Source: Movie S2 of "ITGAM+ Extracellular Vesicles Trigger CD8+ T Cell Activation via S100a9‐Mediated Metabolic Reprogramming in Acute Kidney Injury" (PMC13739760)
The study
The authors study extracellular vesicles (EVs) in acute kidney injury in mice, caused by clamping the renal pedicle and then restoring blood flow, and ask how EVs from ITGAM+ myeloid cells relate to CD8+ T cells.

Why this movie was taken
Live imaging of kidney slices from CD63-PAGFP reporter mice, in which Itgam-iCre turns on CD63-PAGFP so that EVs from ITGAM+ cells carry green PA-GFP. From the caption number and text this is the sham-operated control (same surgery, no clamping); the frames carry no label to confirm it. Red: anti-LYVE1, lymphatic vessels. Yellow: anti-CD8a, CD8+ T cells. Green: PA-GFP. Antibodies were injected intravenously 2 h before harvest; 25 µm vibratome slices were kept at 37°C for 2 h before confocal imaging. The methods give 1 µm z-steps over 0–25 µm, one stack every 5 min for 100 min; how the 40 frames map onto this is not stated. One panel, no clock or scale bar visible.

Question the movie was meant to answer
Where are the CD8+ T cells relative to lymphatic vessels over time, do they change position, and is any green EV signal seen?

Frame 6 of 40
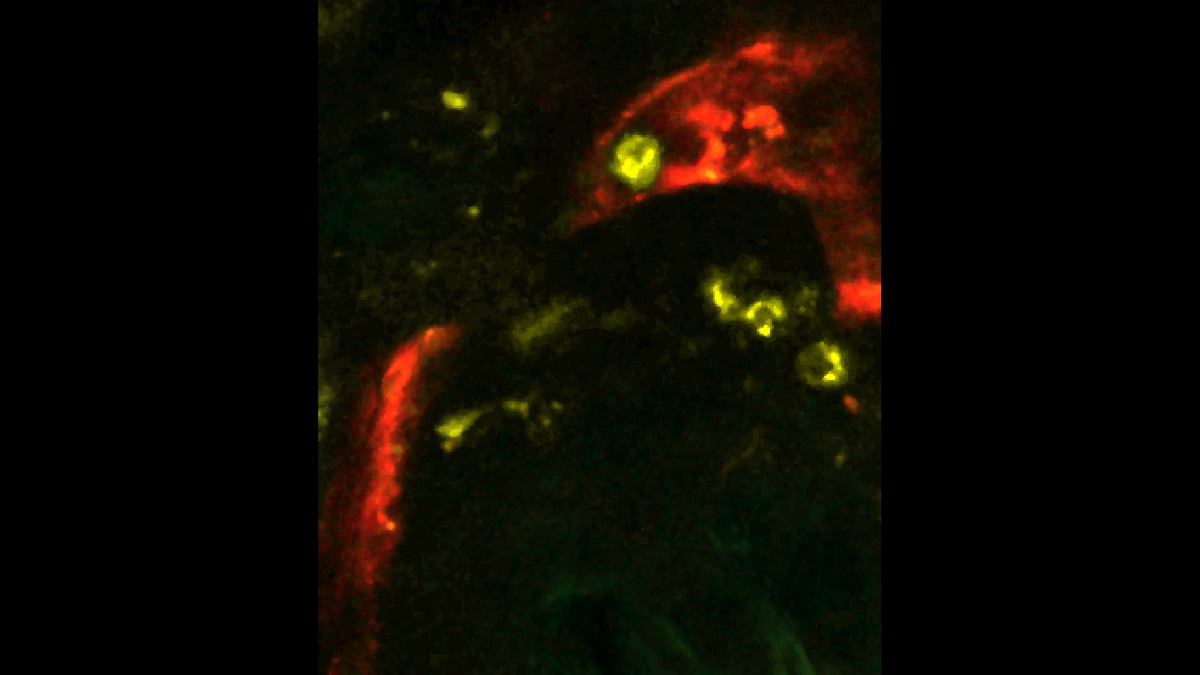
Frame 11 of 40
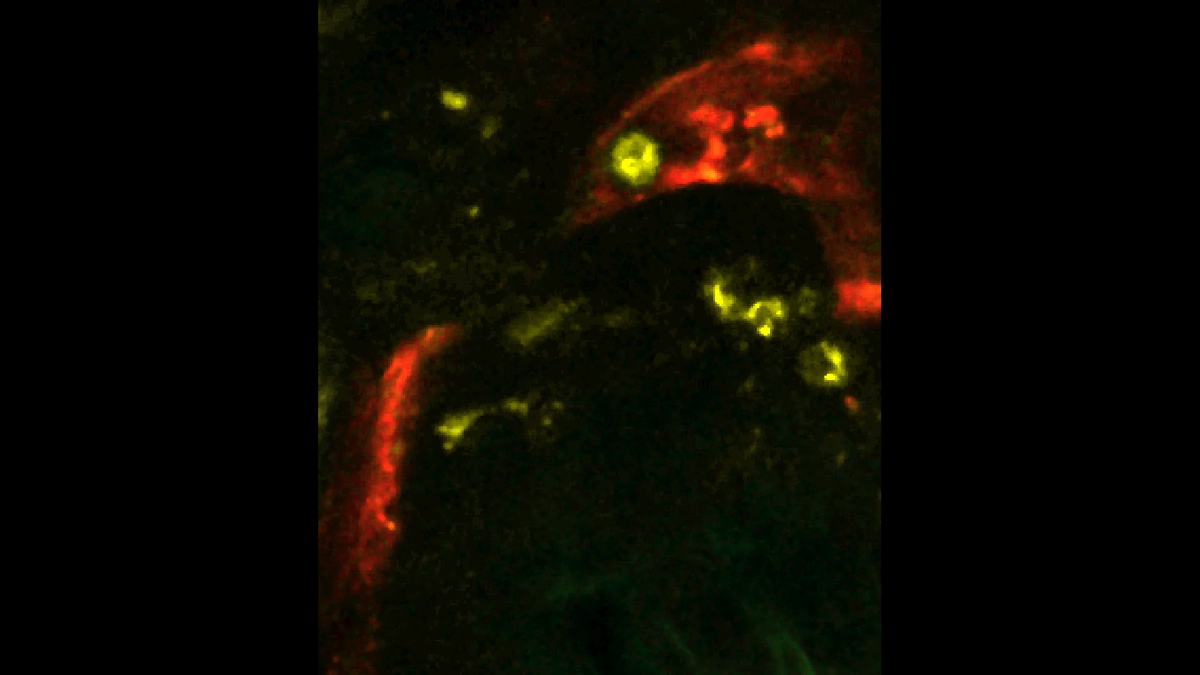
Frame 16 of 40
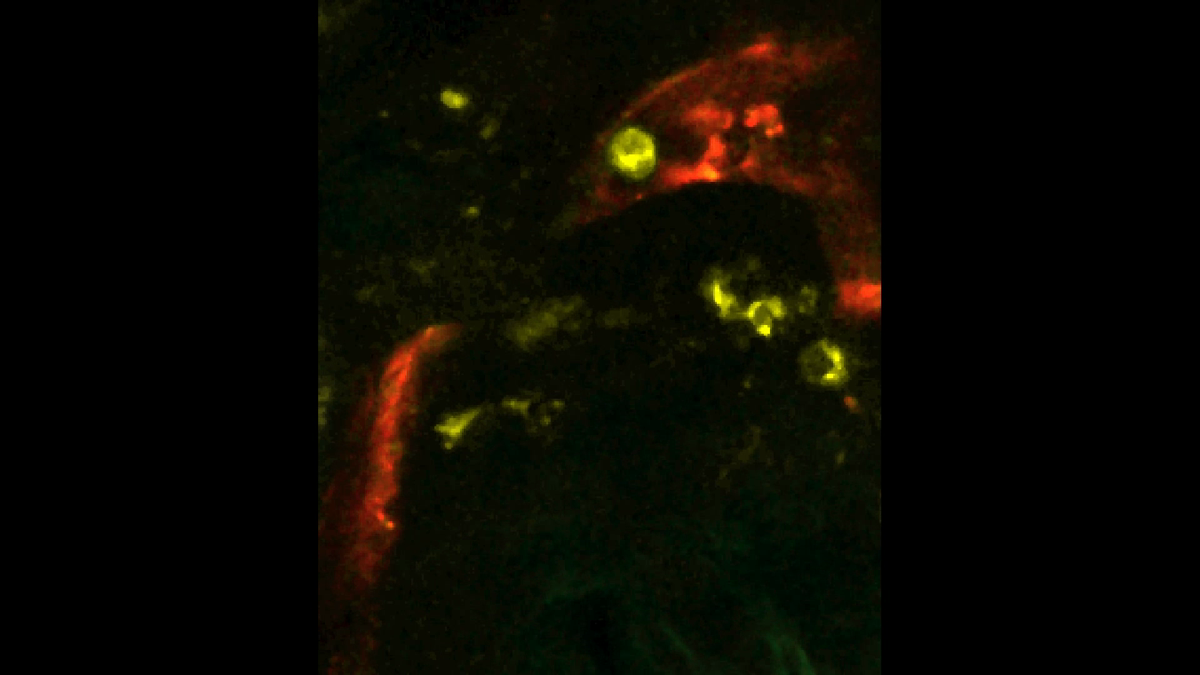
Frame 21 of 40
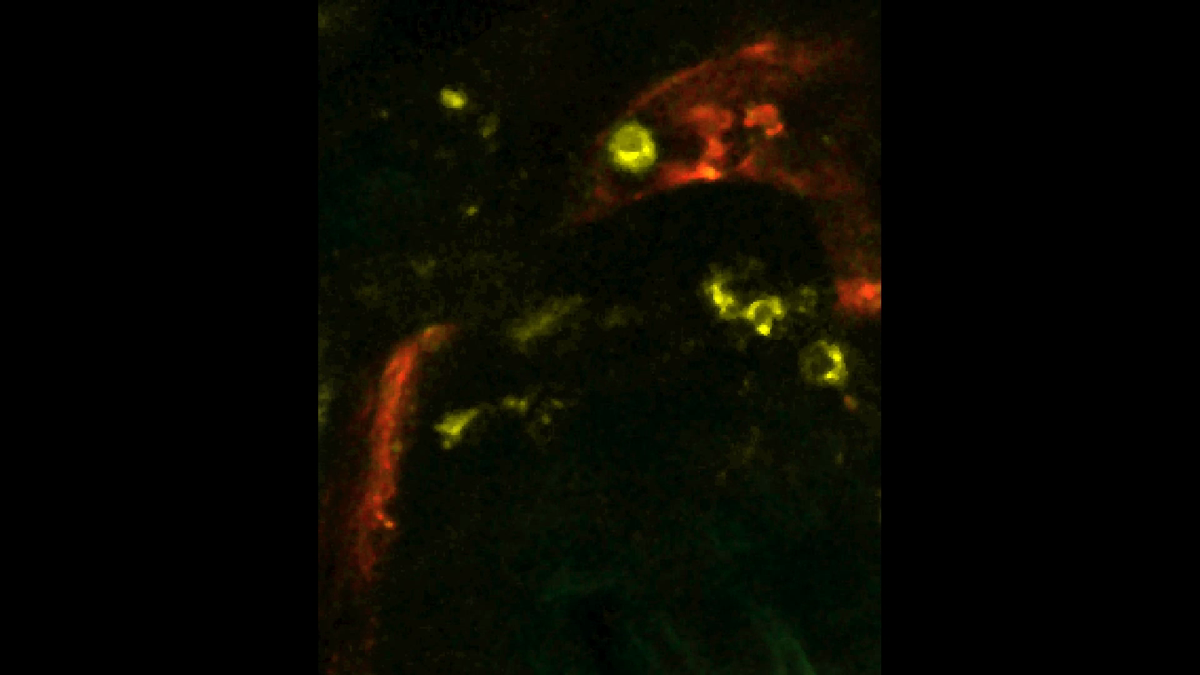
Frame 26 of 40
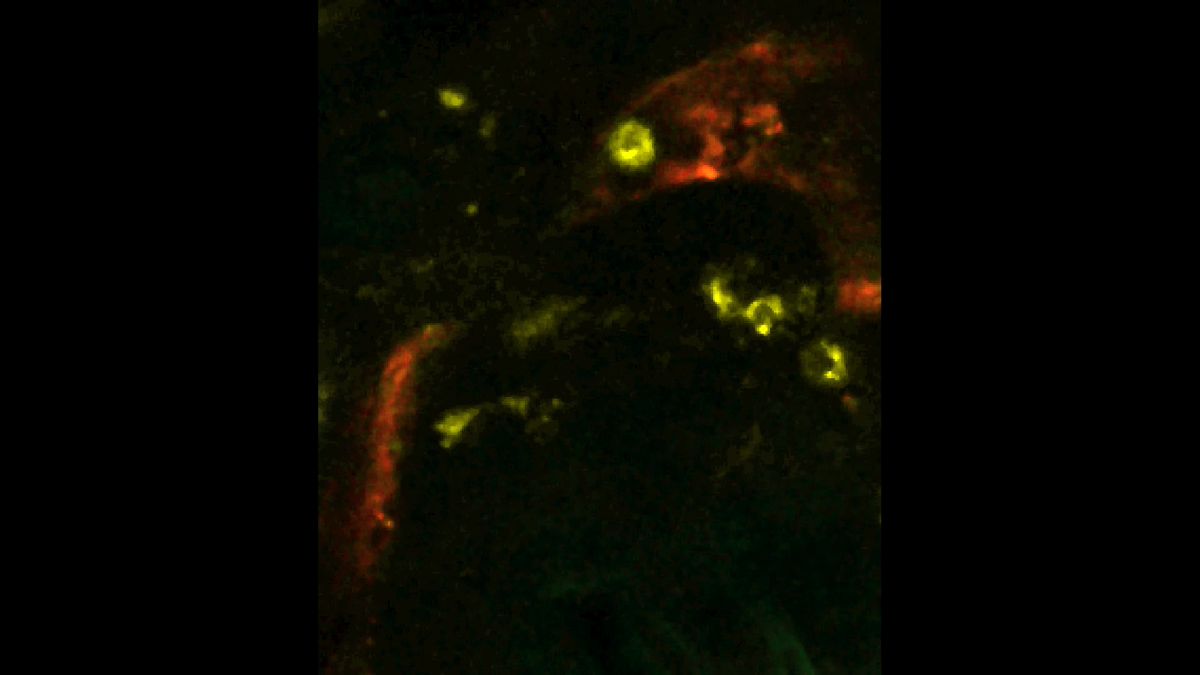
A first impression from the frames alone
One CD8+ cell shifts to the outer lymphatic wall and stops while its CD8 pattern turns over. Seen: relative to the LYVE1 clumps, only this cell moves, by roughly a third of its diameter. It leaves the lower wall region, approaches the outer arched wall and slows to rest. It stays round. Over the same period its bright CD8 goes from a tick-like patch to a broken ring, then to a crescent or band on the side facing away from that wall, and the pattern steadies once the cell stops. Inference: rolling or turning until held by the wall would link both changes. Alternatives are a change in depth, antibody-driven CD8 flow, or light-induced detachment. The outer CD8+ cells serve as internal controls, as they neither move nor repattern.

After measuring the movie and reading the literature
One T cell shifts slightly beside lymphatic wall
In one control kidney slice, 1 of 5 tracked CD8+ objects, a round T cell over a lymphatic vessel, shifted about a third of its width towards the outer wall and nearly stopped; its CD8 patch rearranged early in the move, but it did not turn like a rolling ball and wall contact could not be seen.

What cannot be tested comes first. The movie is one 2D view with no z-stack, second membrane dye, viability dye or scale. It cannot show whether the cell lies inside the lumen, why it moved, or what stopped it. Everything below concerns one cell in one movie.

The round CD8+ cell over the broad LYVE1+ vessel really moves. After drift correction it travels 14.5 px, about 0.31 of its diameter, and 14.0-14.7 px whichever threshold or landmark set is used. It is 1 of 5 tracked CD8+ objects; the other four shift 0.1-3.1 px. Movement creeps in frames 1-9, peaks near frames 12-14 and nearly stops by frames 24-26.

The cell approaches the outer arched wall: the gap shrinks from roughly 22/15 to 12/8 px by frame 15. LYVE1 then bleaches, and the wall beside the cell is almost gone by frame 20. Arrest by wall contact is therefore inference.

The CD8 pattern changes from a tick to a lower band, mainly in one step as fast movement begins. Change over frames 12-16 is 0.12, against 0.016-0.046 in other windows and at most 0.007 in the lower-right cell. The band is largely formed by frame 16, ten frames before the stop, so the claim that it steadies once the cell stops has the wrong timing. Speed and pattern change do not correlate over the movie (rho 0.05). The patch was on the lower side from the start and lags the outline by 2-3 px.

Rolling was testable and came out against. No-slip travel over frames 11-19 predicts about 20 degrees. The texture fits best at 0 to -8 degrees, while synthetic rolls of 16 and 24 degrees are recovered correctly. Slight turning with slip, or a thin mid-section view, would escape this test. Rim width and integrated signal show no gross depth change, but the centre of the cell dims relative to its rim (0.82 to 0.58), so a modest section change remains a serious rival.

My reading is a short in-plane translation, active or passive, with modest CD8 redistribution. Staying round speaks against ordinary crawling, and a nearly stationary cell also carries a crescent.

The other movies cannot test repetition. The source text reports only absent transmigration and absent EV signal in sham; Figure 5 images could not be viewed. T cell patrolling and arrest in lymphatic capillaries is known from inflamed skin (PMC6440485). What is left is a mildly interesting, unexplained CD8 rearrangement in one cell.

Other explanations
1. Rolling until held by the wall (first reader; about 7%). 0 of 1 cells pass. No-slip travel over frames 11-19 predicts about 20 deg after drift correction (24 deg raw). The texture fits best at 0 to -8 deg (r 0.85, 0.84); at -16/+16 deg r is 0.61/0.38 and at -24/+24 0.23/0.04. Synthetic rolls of 16 and 24 deg are recovered at the right angle with r 0.97-0.98. Turning of up to about 8 deg with slip is not excluded. Limits: assumes the view shows mainly one hemisphere; free 3D fits are not specific, since mirrored or turned nulls reach r 0.70-0.86.
2. Change in depth or section with lateral shift (about 23%). Would explain the step at frames 11-16 and the falling centre/peak ratio. Against: constant rim radii, no extra signal loss. Not testable without z.
3. Antibody-driven CD8 redistribution alone (about 10%). Cannot move the outline at four thresholds; the lower-right cell, labelled alike, barely changes. May contribute to the pattern.
4. Local tissue shift or drift (about 3%). LYVE1 clumps move only 1.5 px relative to the rest, and the wall stays.
5. Light-induced detachment or damage: untestable, no unilluminated control. About 2%, without direct evidence.

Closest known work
Nearest opened: PMC6440485 (passages), intravital imaging of inflamed mouse ear skin, in which T cells patrol, cluster and frequently arrest within lymphatic capillaries. Same: limited movement and arrest of T cells at lymphatics. Differs: inflamed skin in vivo, CD4+ effector/memory cells, genetic label, no CD8 surface pattern. Left as new: only the CD8 rearrangement at movement onset in one cell in a sham kidney slice.
Not opened, abstracts only: PMC6426755 (review of intraluminal leucocyte crawling); PMC3619129 and PMC3131241 (membrane proteins gathering at the T cell uropod).
Source PMC13739760 (opened): transmigration in injured kidney, none in sham.

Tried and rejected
Phase correlation failed on a software argument, replaced by template matching. The lower-wall template lost lock after frame 17 and was not used. Free 3D rotation fits were rejected because nulls fit as well. Speed scaling with pattern change: no correlation. Single-frame late pattern change near frames 36-38 did not survive averaging. Wall contact at the stop was abandoned because of red bleaching. No physical speed is given: no scale bar and an uncertain frame interval.

